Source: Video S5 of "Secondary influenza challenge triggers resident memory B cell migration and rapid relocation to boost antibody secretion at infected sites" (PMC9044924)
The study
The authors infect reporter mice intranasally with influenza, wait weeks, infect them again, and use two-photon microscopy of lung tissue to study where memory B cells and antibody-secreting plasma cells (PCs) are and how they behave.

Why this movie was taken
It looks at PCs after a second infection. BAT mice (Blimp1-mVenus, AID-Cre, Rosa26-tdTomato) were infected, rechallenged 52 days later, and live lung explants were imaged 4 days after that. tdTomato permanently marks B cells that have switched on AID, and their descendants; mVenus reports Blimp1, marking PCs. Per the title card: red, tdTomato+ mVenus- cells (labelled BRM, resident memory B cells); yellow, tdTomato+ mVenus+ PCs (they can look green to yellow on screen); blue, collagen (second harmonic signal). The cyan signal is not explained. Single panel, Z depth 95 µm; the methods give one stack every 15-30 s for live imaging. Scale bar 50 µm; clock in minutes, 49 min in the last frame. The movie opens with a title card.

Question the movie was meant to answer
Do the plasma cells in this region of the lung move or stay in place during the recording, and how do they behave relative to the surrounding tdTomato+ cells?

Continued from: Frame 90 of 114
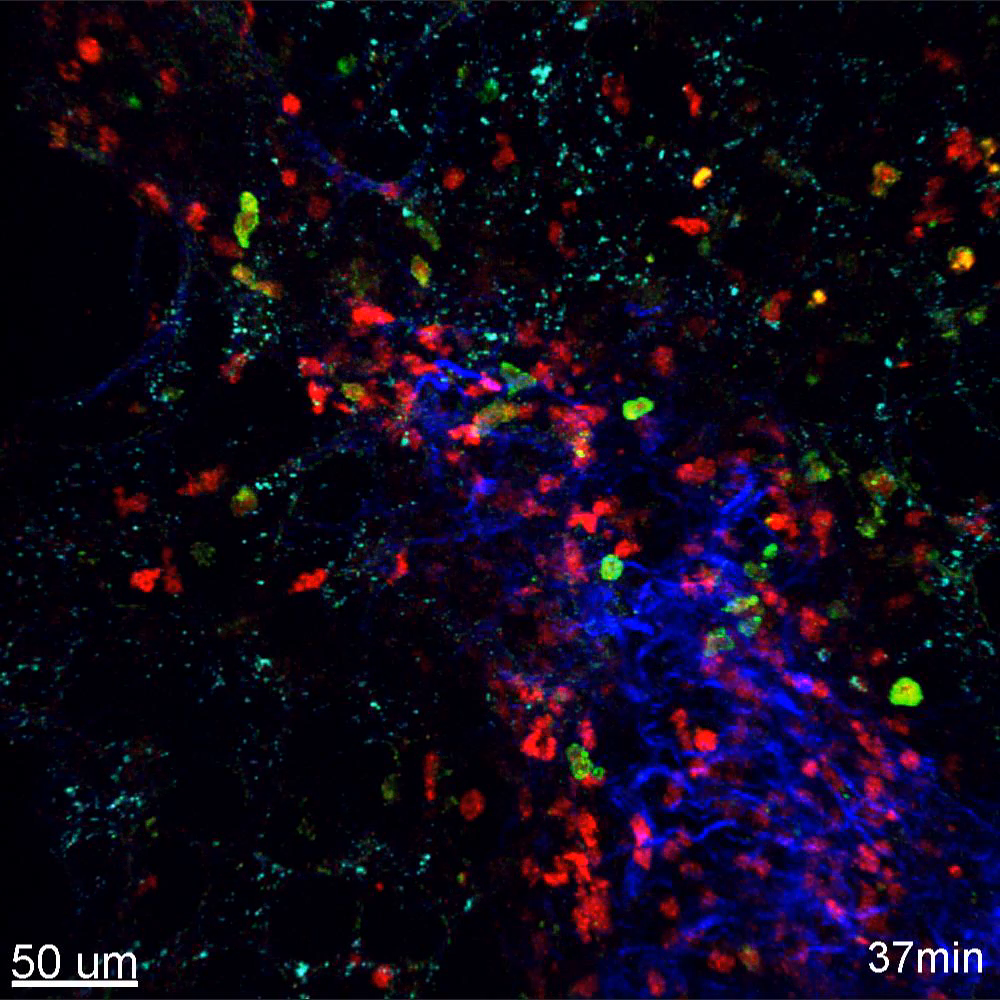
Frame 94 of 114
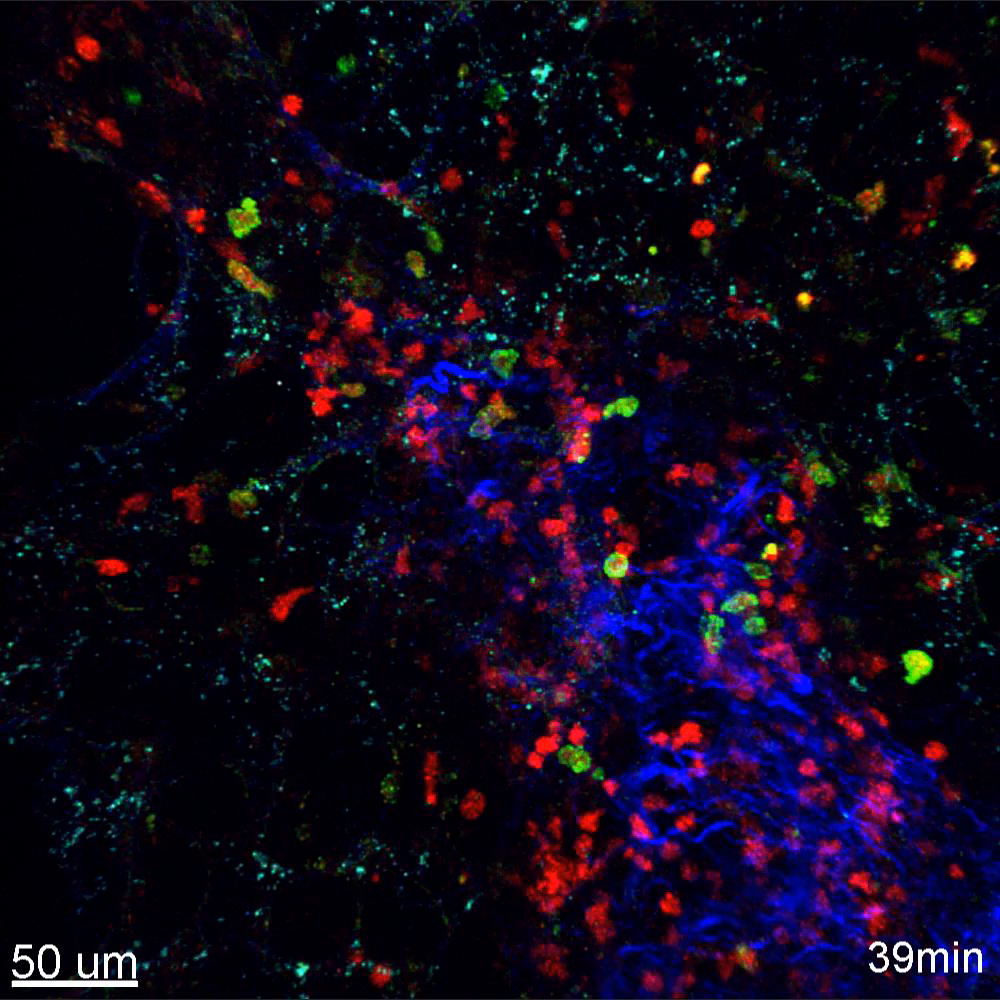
Stopped plasma cells restart while others halt, and even the "retained" group is not wholly still. At the tract's outer margin, the bright cell that had rounded up elongates by about 38 min, then moves some 12 µm and becomes compact again, probably as a new front forms and then subsides. Its pause was therefore not settlement. The cell beside the thin collagen bundle does the reverse: it shifts about 8 µm, mostly by 38 min, then compacts and stays put.

Contrary to the earlier suggestion of durable retention, one small, bright double-positive cell creeps steadily, about 6 µm in 2 min, while its counterparts and the round tract plasma cell hardly move. The mVenus+ group in the tract only reshapes.

At the crowd's edge, a plasma cell stretches and shifts about 7 µm to meet tdTomato+ mVenus- cells, so here it makes the approach. In the sparse tissue, two tdTomato+ mVenus- cells cover about 12-14 µm, one probably within a single half-minute step.

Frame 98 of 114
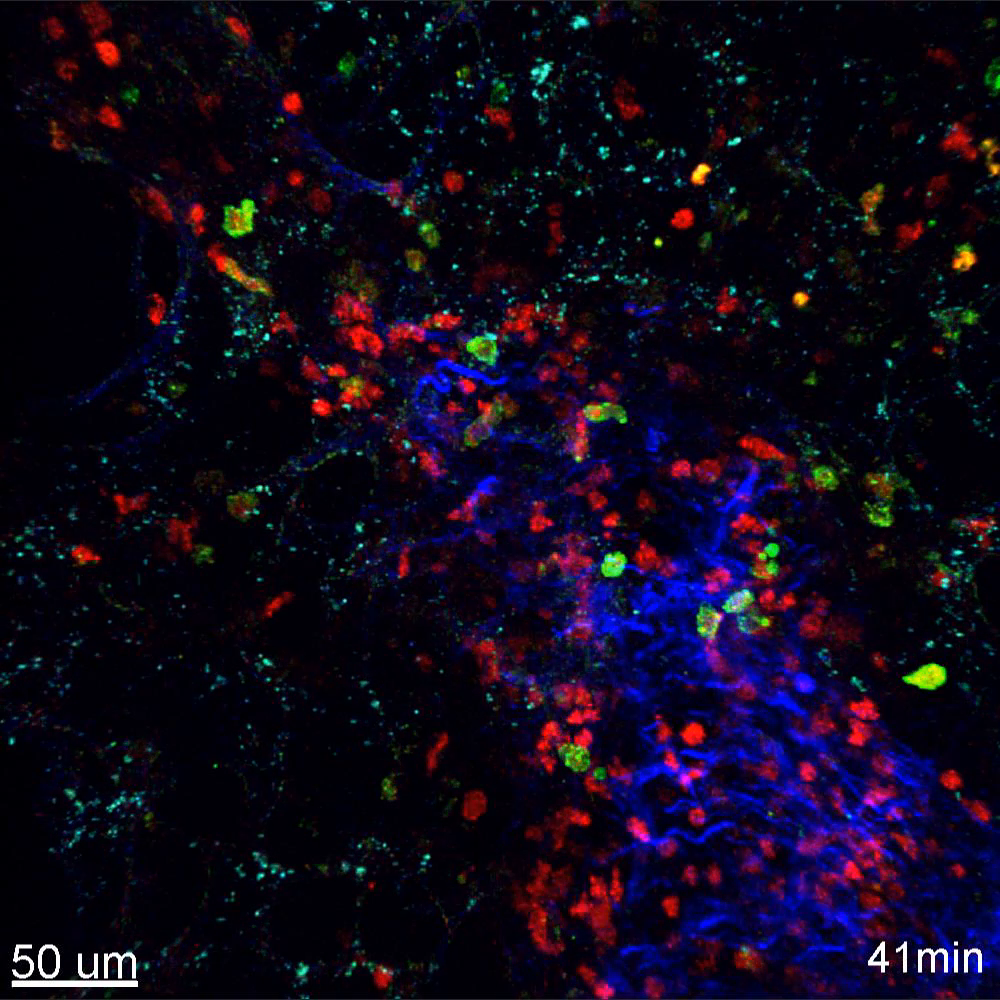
Plasma cells again divide between crawling and holding place, and runs can reverse. At the tract's outer margin, the bright plasma cell drops back about 7 µm by 40 min, then becomes teardrop-shaped with its tail toward the collagen and barely advances, perhaps because its rear stays attached. Near the curled collagen fibre in the upper crowd, another moves about 11 µm, mainly after 40 min, rounding up as it goes. A third, at the crowd's edge, elongates into a curved shape and overlaps a tdTomato+ mVenus- cell.

The tract's mVenus+ group and round plasma cell only reshape. Close by, a plasma cell and tdTomato+ mVenus- cells move up against a small mVenus+ body that has held its place since the recording began. At about 5-8 µm it is smaller than the plasma cells, so it could be a fragment or one end of a cell reaching in from another depth.

The small, bright double-positive cells in the sparse tissue shift less than 2 µm. The one that had been creeping has stalled about 12 µm from where it started. Two tdTomato+ mVenus- cells there move 9-12 µm, comparable to the fastest plasma cell this time.

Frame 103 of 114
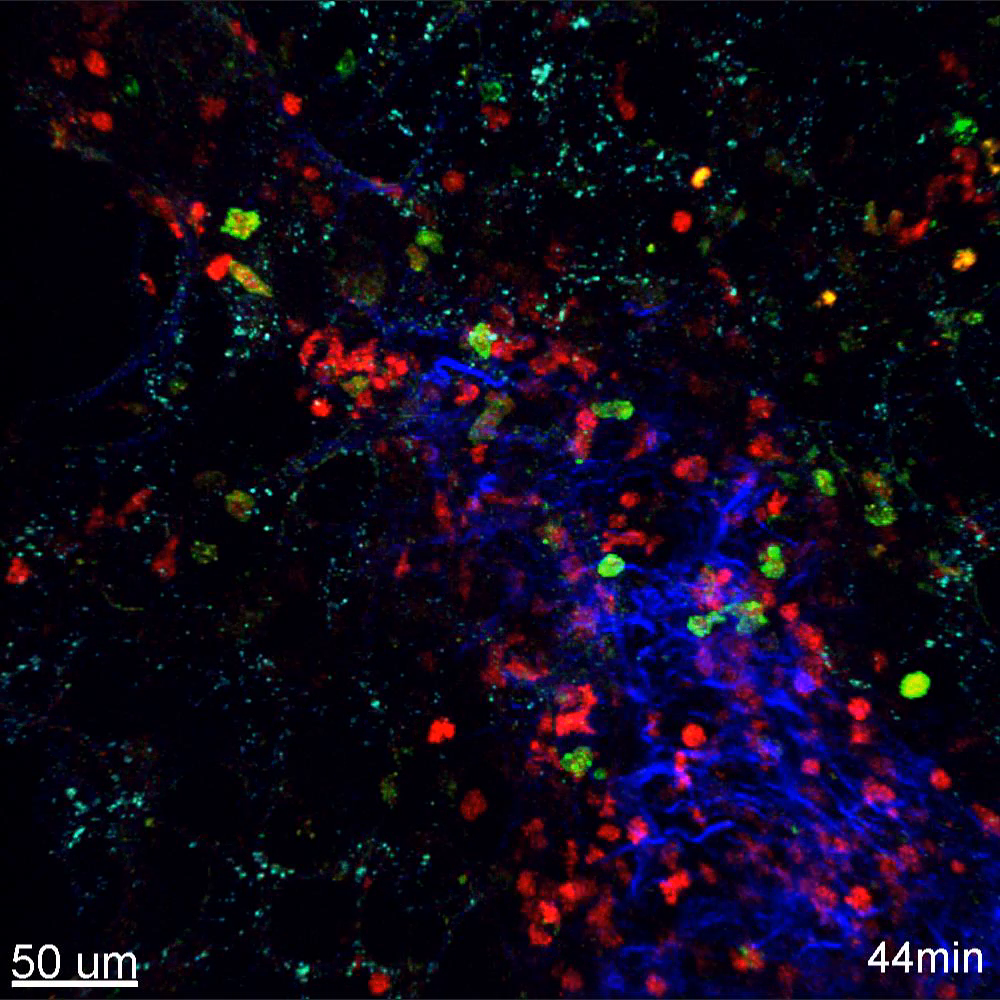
Plasma cells again show short runs and reversals. In the sparse tissue, the small, bright double-positive cell that had crept out about 12 µm returns: it moves about 10 µm back within half a minute, then settles within about 1 µm of where it began. A slow outward creep and a sudden return would fit a tether that stretched and recoiled, though being dragged by an unlabelled neighbour is also possible. Its counterparts remain fixed. Farther out, a strongly mVenus+ cell probably covers about 24 µm in two bursts separated by a pause. It carries almost no tdTomato, so it may be a plasma cell from outside the marked lineage or another Blimp1-expressing cell.

At the tract's outer margin, the teardrop-shaped cell backs about 6 µm toward its tapered end, then rounds up and stops. That end may have been an attachment pulling the body in, or a new front, rather than a lagging rear.

Near the tract's group, the neighbouring plasma cell slides over the small fixed mVenus+ body, so the two look like one lobed cell. The round tract plasma cell holds place. In the upper crowd, tdTomato+ mVenus- cells gather into a dense cluster around a dim plasma cell that barely shifts; contact still does not show signalling.

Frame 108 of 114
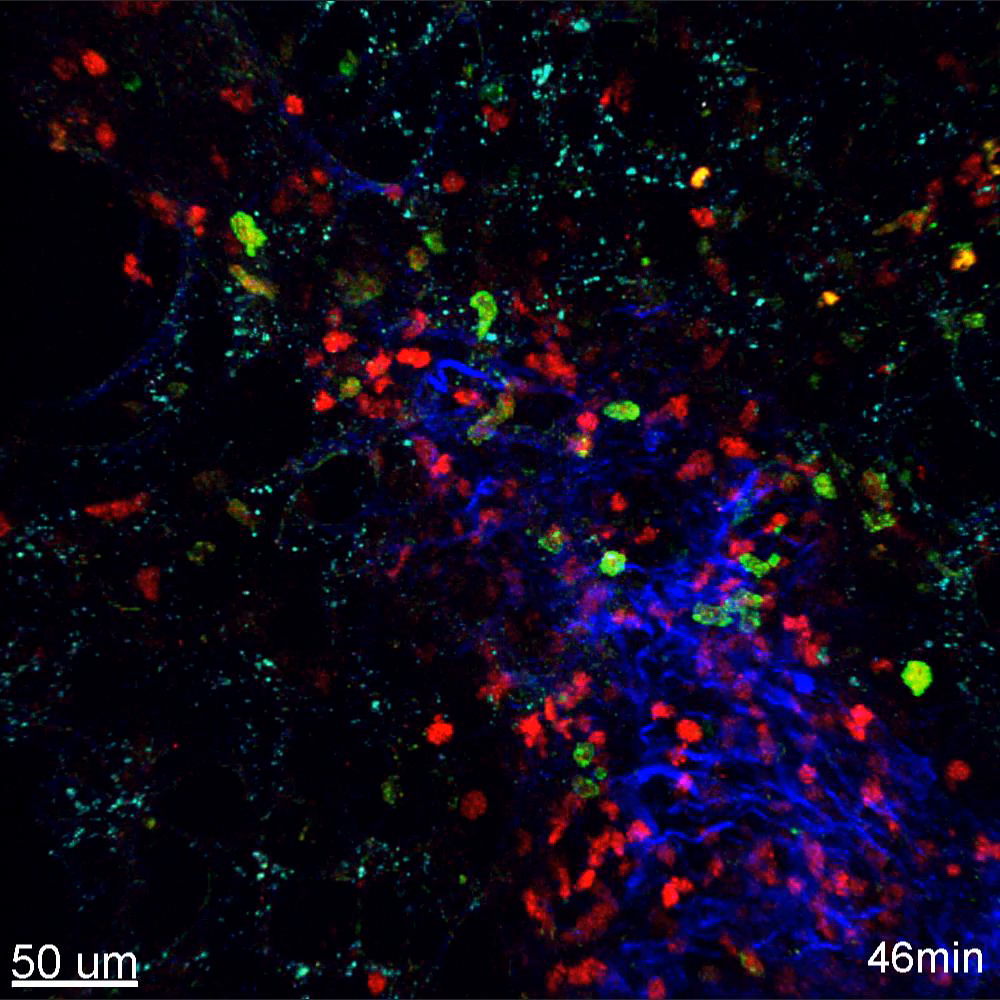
Plasma cells keep crawling in short runs while their contacts dissolve. In the upper crowd, the tdTomato+ mVenus- cluster loosens from about 45 min into separate cells, yet the dim plasma cell among them shifts only about 2 µm, so the gathering was another passing encounter.

Nearby, a plasma cell by the curled collagen fibre stretches and moves about 10 µm away from it, while the one above the former spindle changes from many-lobed to elongated with only 4-5 µm of shift, probably as one front begins to dominate.

Low in the crowd, the two plasma cells that met at about 31 min come apart from about 45 min, ending about 13 µm apart. Their joint outline had stayed larger than either alone, so two overlapping cells explain it better than a division, although a brief loss of one from the imaged depth cannot be excluded. About 14 min together makes this a much longer contact than most here, but still not a permanent one.

The bright margin cell only reshapes and creeps about 3 µm. The round tract cell and the small, bright double-positive cells hold place, including the one that had returned.

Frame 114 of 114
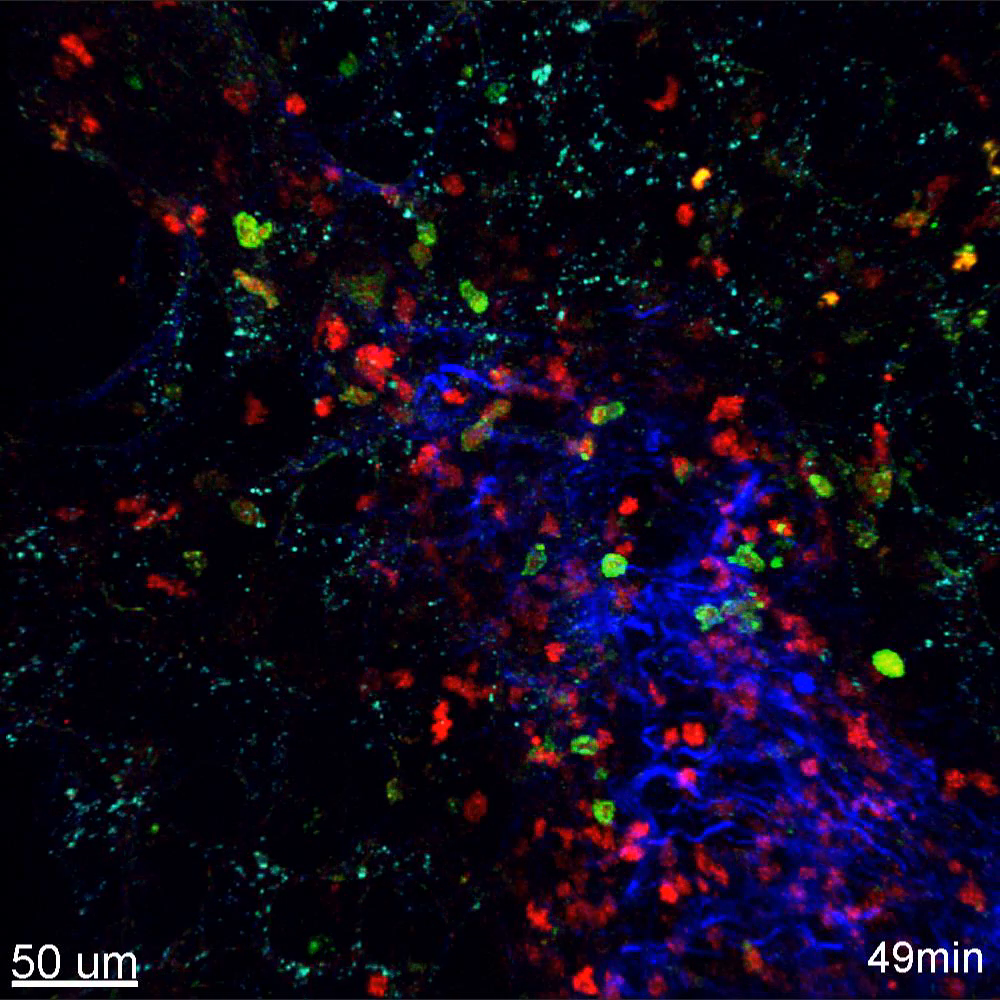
Plasma cells are still crawling in intermittent runs at the end. The bright cell at the tract's outer margin stays nearly still until about 48 min, then moves some 12-13 µm back toward the collagen in the last minute, probably after re-forming a front. By the crowd, another creeps about 10 µm, mostly before 48 min, and tapers. Low in the crowd, the two plasma cells that had overlapped part further, from about 13 to 27 µm, with most of the travel by the lower one, so their long contact did not bind them.

A tdTomato+ mVenus- cell briefly overlaps an elongating plasma cell that shifts about 6 µm, without visible arrest. The round tract cell and the small, bright double-positive cells hold place.

Over 49 min, then, plasma cells here are neither uniformly settled nor uniformly migratory: many move in bursts, usually less than the most active tdTomato+ mVenus- cells. Their contacts are mostly brief, though a few last about a quarter of an hour. Because this region was chosen as rare, its share of movers cannot stand for the whole lung.

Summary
The lung keeps memory B cells from a first influenza infection, and they probably supply most of the plasma cells present four days after rechallenge; related work finds that resident memory cells respond early, near infected alveoli (PMC11044945). Throughout, tdTomato+ mVenus- cells crowd along a collagen tract, while fewer double-positive plasma cells lie in, beside and beyond it. From the first minutes, some plasma cells crawl at about 4 µm/min, then round up and stop. One above the spindle-shaped cell pauses until about 11 min, stretches and runs at 24-26 min, and ends only about 26 µm from its 12-min position. The spindle-shaped cell, still early on, creeps about 22 µm between 24 and 36 min. A plasma cell leaves a packed group within the tract at 26-31 min, and a bright cell at the tract's margin alternates runs and pauses until 49 min. Meanwhile a round tract cell and most small, bright double-positive cells hold place. Polarity probably switches on and off cell by cell, so neither Blimp1 expression nor collagen-rich tissue alone enforces arrest.

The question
Plasma cells here do both: many crawl in bursts, while others stay in place. Most runs cover 5-15 µm. The most active tdTomato+ mVenus- cells go faster and farther, but typical members of the two populations overlap, with net shifts of about 5 µm in 6 min for cells that could be followed that long. Contacts mostly dissolve within minutes. Exceptions are a plasma cell that stays beside a tdTomato+ mVenus- cell for about 17 min, and two plasma cells that overlap from about 31 to 45 min; both pairs then part. The movie shows plasma-cell migration clearly (frames 15-21, 64-73, 82-94, 108-114) alongside retention (the round tract cell and small bright cells, frames 68-114). By contrast, in the study's Video S1 of a lung 42 days after one infection, a dense plasma-cell cluster keeps nearly the same outline for 16 min. Timing, rechallenge and packing all differ there, so the cause of the contrast is open. The comparison with tdTomato+ cells is only partly answered, because crowded cells lose their identities and some leave the imaged depth. The title calls this rare, so it cannot give the usual fraction of movers. In bone marrow, plasma cells also divide into slow and faster-moving groups (PMC11466647).

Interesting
1. One small, bright double-positive cell creeps about 12 µm outward from 35 to 41 min, then returns about 10 µm within half a minute and settles at its starting place. A tether that stretches and recoils would fit, as would dragging by an unlabelled cell. Confidence in the motion is high, in its cause low; 3D tracking with labelled stroma and macrophages, and integrin or CXCR4 blockade, would test this.

2. These small cells hold place, are only about 6-11 µm across and have a higher tdTomato-to-mVenus balance than most of the crawling plasma cells. They could be a separate plasma-cell state, dying cells or autofluorescent material; lung macrophages can glow across both channels (PMC5647329). Confidence in the pattern is moderate, in its meaning low; spectral imaging of reporter-negative lung, viability dye and CD138 staining would separate these.

3. Contact times look uneven: tdTomato+ mVenus- cells gather around nearly stationary plasma cells (about 33-36 and 42-45 min) and disperse, yet two pairs last about 14-17 min. Adhesion or attraction may hold some pairs, or crowding and overlap in depth may mimic it. Confidence is low; compare contact times with randomised 3D tracks, then block integrins or chemokine receptors.

